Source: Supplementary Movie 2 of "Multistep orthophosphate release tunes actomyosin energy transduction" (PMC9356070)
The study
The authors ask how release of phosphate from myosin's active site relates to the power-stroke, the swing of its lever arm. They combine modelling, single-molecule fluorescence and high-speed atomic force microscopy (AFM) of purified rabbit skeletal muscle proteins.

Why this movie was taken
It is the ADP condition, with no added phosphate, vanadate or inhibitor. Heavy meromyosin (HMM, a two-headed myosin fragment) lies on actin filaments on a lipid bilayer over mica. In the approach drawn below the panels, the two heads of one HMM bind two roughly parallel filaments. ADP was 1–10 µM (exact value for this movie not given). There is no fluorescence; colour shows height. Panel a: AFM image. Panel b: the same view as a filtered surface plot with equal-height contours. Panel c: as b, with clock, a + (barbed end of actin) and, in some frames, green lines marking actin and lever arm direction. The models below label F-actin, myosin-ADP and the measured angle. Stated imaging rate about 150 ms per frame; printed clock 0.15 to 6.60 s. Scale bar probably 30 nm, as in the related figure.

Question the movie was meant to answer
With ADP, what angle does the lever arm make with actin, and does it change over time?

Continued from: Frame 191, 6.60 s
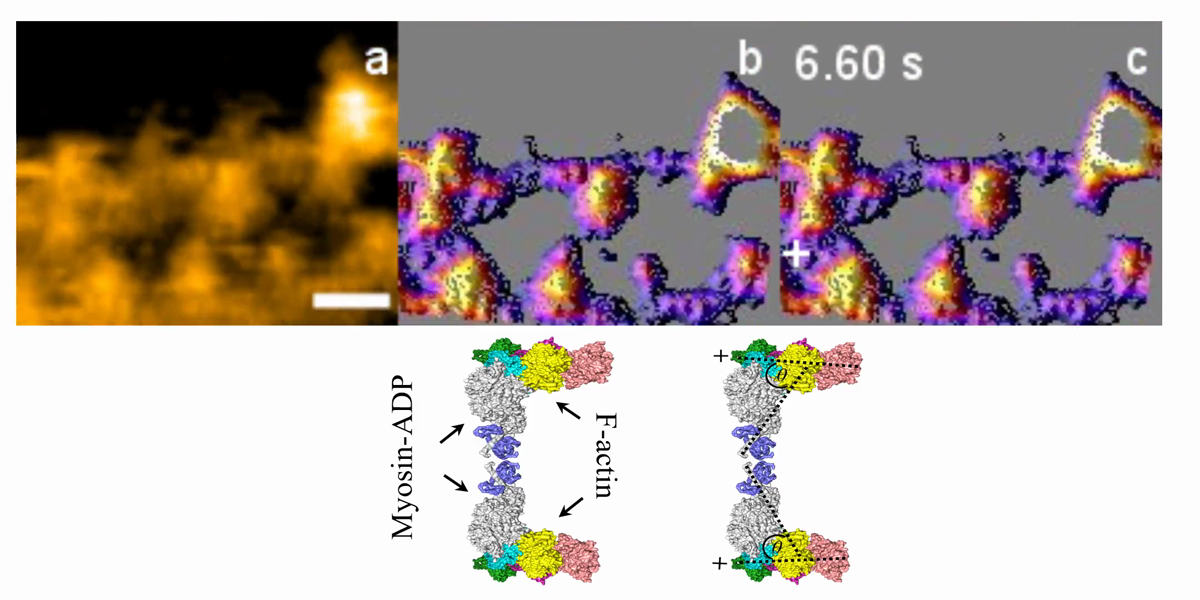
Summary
Myosin II grips actin with its motor domain and swings a lever arm toward the barbed end. ADP without phosphate should favour strongly bound, post-stroke heads. HMM appears to span two filaments from 0.15 to 0.60 s, then the bridge is lost. By 0.90 s a head sits about 43 nm toward the pointed end, probably after rebinding, and it holds there until 2.85 s with its lever wobbling. Another protein joins it only at 1.95–2.10 s. At 3.00 s the site is bare for one scan as the view jumps. At 3.15 s a head is back at the same site, probably the same one. From 3.30 s a second head on the lower filament meets it, and the pair lasts, with faint and intermittent contact, to about 4.35 s. The view jumps or cuts at 4.50 s. The lower facing head is gone by 4.80 s, while the upper keeps its lean through 5.10 s (one scan, shown twice). Another jump comes at 5.25 s. A new pair then touches, on and off, from 5.40 to 6.45 s, and a gap opens at 6.60 s. No head visibly walks along actin. Most shared shifts are movements of the view, but the filaments also shift relative to each other by several nanometres.

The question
Partly answered. All but one of 34 marked levers lean toward the barbed end, at about 35–72° to actin with a mean near 54° by my estimates from the authors' lines. This is close to the 54.1 ± 12.1° the study's supplement reports for HMM bridging parallel filaments in ADP. Within traceable stretches the angle fluctuates without sustained change: 47–72° for a lone head from 0.90 to 2.85 s, and 44–63° (upper) and 49–64° (lower) for the best pair from 3.30 to 4.20 s. No stroke reversal is seen. This fits a post-stroke ADP state, but limits remain: many frames are unmarked, some lines do not follow the axis of the mass, view jumps prevent following one molecule throughout, and bound ADP is inferred. The movie alone cannot compare this angle with a phosphate-bound state.

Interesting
Heads without a visible partner keep the post-stroke lean (0.90–2.85 s and 4.80–5.10 s). Paired levers change in opposite directions at 3.45–3.75 s, when one filament appears to slide about 6 nm past the other, but not at 0.30–0.60 s, when only the upper lever moves. The lean may belong to the head itself, while filament sliding adds strain. I am moderately sure of the first and unsure of the second. Single-headed S1 could test the lean, and measuring filament spacing and sliding alongside both angles could test the strain.

Myosin may return to sites set by actin's helix. A head reappears at the same site after an empty scan (3.00 s), when a low bump lies about 35 nm away, near actin's half-helical repeat of about 36 nm (PMC11296705). The 0.90 s change of site (43 nm) and the two parallel levers at 5.10 s (about 42 nm) are a little longer. Actin's helix may decide which sites present heads flat to the tip, or binding may be cooperative. With few events, confidence is low. Spacing statistics at several HMM concentrations would help.

At 5.25 s, one marked lever leans toward the pointed end (about 117°). It could be strained by a partner, on oppositely oriented actin, mistraced, or in an earlier stroke state. Confidence is low. Polarity-marked filaments and repeated measurements, with and without a second attachment, could separate these.

